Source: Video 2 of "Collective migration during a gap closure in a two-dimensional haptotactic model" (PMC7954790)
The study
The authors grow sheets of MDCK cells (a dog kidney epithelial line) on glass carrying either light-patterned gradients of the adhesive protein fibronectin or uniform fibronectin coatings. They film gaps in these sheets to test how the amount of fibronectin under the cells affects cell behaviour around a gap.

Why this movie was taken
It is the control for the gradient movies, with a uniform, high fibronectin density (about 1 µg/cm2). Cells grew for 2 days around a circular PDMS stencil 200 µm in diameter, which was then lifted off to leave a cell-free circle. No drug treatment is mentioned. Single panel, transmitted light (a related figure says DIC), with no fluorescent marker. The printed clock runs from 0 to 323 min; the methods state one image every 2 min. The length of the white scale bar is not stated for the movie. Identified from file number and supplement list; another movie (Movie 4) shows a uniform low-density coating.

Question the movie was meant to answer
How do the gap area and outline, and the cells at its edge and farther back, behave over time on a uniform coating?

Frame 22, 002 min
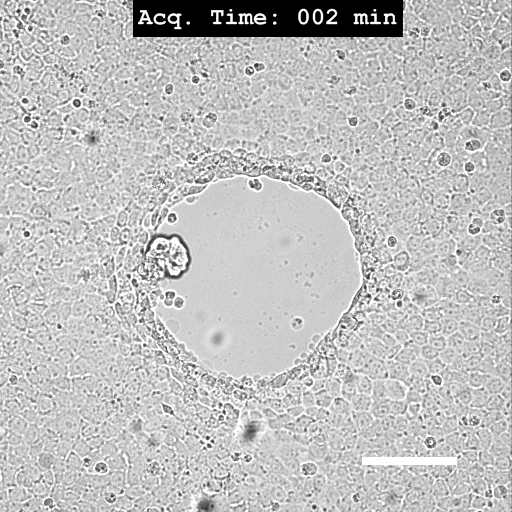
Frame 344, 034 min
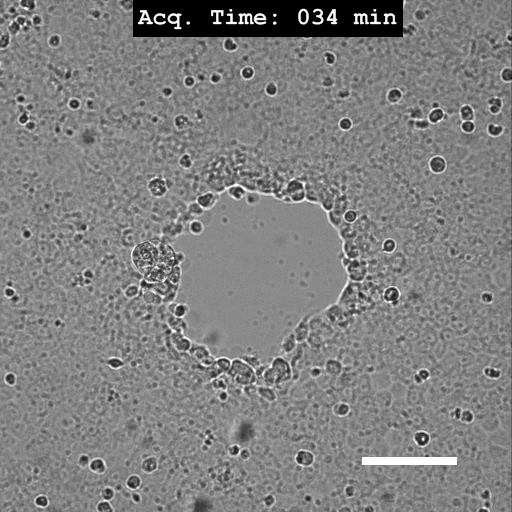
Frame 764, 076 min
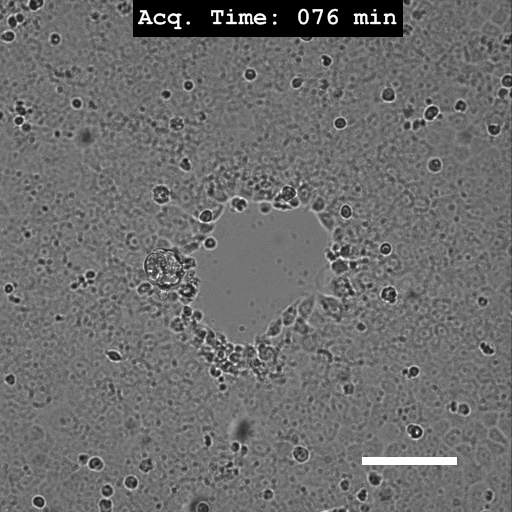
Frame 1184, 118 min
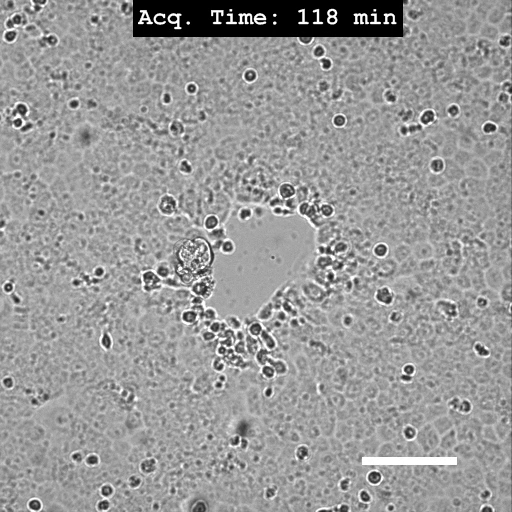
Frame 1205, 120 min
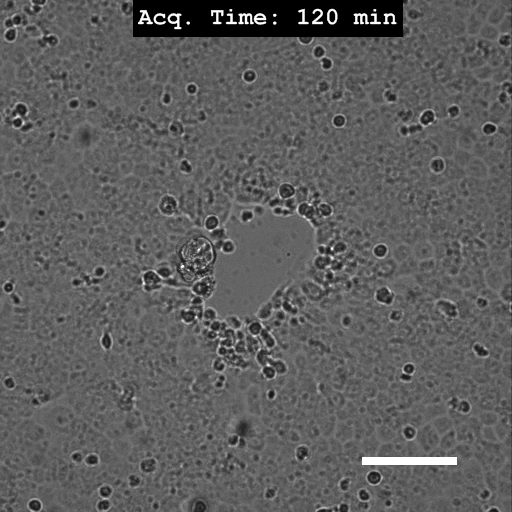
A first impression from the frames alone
Closure breaks symmetry on a uniform coating: the top margin is nearly pinned while the opposite sheet supplies the flow. Frames show a near-circle becoming a polygon and then an oblique slit by about 160-170 min. The top margin joins in early, then creeps, while the bottom and lower right margins keep advancing. The sheet above barely flows, while cells below and right move gapward. Background predicts no built-in direction, and a uniformly tensioned cable would tend to round the gap. Inference: the limit lies in the sheet, for example local crowding, stronger anchorage, or rim damage above, so each sector's follower compliance sets its edge speed. Fibronectin patchiness is an alternative.

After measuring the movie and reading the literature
Uneven gap closure goes with uneven sheet flow
In one film of a round gap in a kidney-cell sheet on an even coating, the gap narrowed to a slanted slit because the edge and the cells just behind it moved in less at the top and upper right than elsewhere; the top edge was slow, not pinned, and the cause is untested.

The tests that would establish cause cannot be run here: no replicate gaps, no flow before stencil removal, no force map and no fibronectin image. What follows describes one gap.

That gap, in an MDCK sheet on uniform fibronectin, turns from nearly round (aspect ratio 1.07) into an oblique slit (2.75) by 166 min. The first reader saw this correctly but overstated the rest. The stage drifts by about 7 px, shown by specks on bare glass and dirt spots, and this inflated the one-sided term from 11 to 17 px. After correction the edge advances 39 px at the top, 31 at upper right, 61 at lower right, 66 at the bottom, 53 at lower left and 58 at upper left by 128 min. The top is slow rather than pinned, keeping pace for about 50 min. The upper right is slowest and stops near 118 min. Four of 12 sectors lag in both successive epochs, three of them top or upper right.

Nor does the opposite sheet alone supply the flow. Patches near the margin move inward 25 px at lower right and 23 at the bottom, but also 21-23 at left and upper left, against 3-5 at top and upper right. The tracker recovers a synthetic 20 px shift in that quiet sector in 6 of 6 tracks. Farther above, the sheet does move in by 10 px.

Edge and adjacent sheet move together over the whole period (rho 0.88-0.92, null up to 0.63). Several results limit the reading. Farther out the correlation is inside the null. In the later epoch the near correlation only equals its null (0.59). Flow-first and edge-first lags are similar (0.62 and 0.59), so neither followers nor edge can be named the driver. Edge speed persists weakly or not at all. Rim crowding does not predict displacement, and a coating defect remains open.

Among other movies, 1 of 1 uniform-coating film also closes unevenly, in another direction and crudely measured; 0 of 1 repeats this pattern. Gradient films could not be tested.

Figures 1-4, text and supplement captions show area, cell size and proliferation, not angular advance or flow on uniform coatings; supplementary images could not be viewed. The nearest paper, PMC6110746, already ties uneven MDCK margins to follower mechanics. What is left is a single-gap illustration of known sheet heterogeneity.

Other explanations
1. Stage drift (artefact): shown and corrected; inflates one-sidedness by about half but leaves a 31-66 px range. Not the whole cause.
2. Off-centre closure point: real but insufficient. After recentring, fractional closure at 108 min is still 0.38-0.42 at upper right against 0.63-0.64 at lower right, bottom and upper left.
3. Rim crowding or damage: initial rim contrast and width do not predict edge displacement (rho -0.19 and 0.33, 12 sectors). Debris later gathers at the top edge, cause or consequence. About 10%.
4. Denser cells behind the slow edge: texture scale 11.2-12.8 px in all sectors, with the upper right at the low end; measure not calibrated, so cannot tell. About 10%.
5. Fibronectin patchiness: no labelled image of this field; not excluded. About 15%.
6. Local edge curvature with mixed crawling and cable (PMC4510701): may keep a slit elongated; untested here. About 5%.
7. Edge cells pulling the sheet: fits the simultaneous correlation as well as the preferred direction does; the lag test does not separate them.

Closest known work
PMC6110746 (opened at passages), the nearest: MDCK margins released from confinement; local follower traction and stress rise behind future leaders before they emerge. Same: heterogeneous sheet behind the edge tied to uneven advance. Left as new: only a description of one closing circular gap's slit shape, closure offset and matching near-sheet flow, without forces.
PMC4510701 (opened at passages): edge curvature changes edge speed through crawling and cable; geometry is imposed.
PMC8126771 (opened at passages): mouse neuropore gap closes asymmetrically and stays elongated; crawling raises and purse-string lowers aspect ratio; embryo geometry is the cause.
PMC4309897 (opened at passages): circular gaps, mainly non-adherent, in keratinocytes; large-scale remodelling matters; no sector analysis in passages read.
PMC5990758 and PMC4831833 (abstracts only): density and initial confining geometry affect edge speed.

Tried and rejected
Drift as whole cause. Tracker blindness at the top. Rim thickness or contrast as predictor. Early edge speed as predictor. Texture scale as crowding proxy (uncalibrated). Lagged flow/edge test for who leads: undecided. Deep sheet flow as predictor: inside null. First segmentations of Movies 1, 3, 4 leaked; rerun usable only for Movie 4. Movie 4 far-field registration inconsistent between sectors. An edge/flow rho of 0.96 from a check is superseded: its two centres differed and its windows lay close to the rim; a check is used instead.

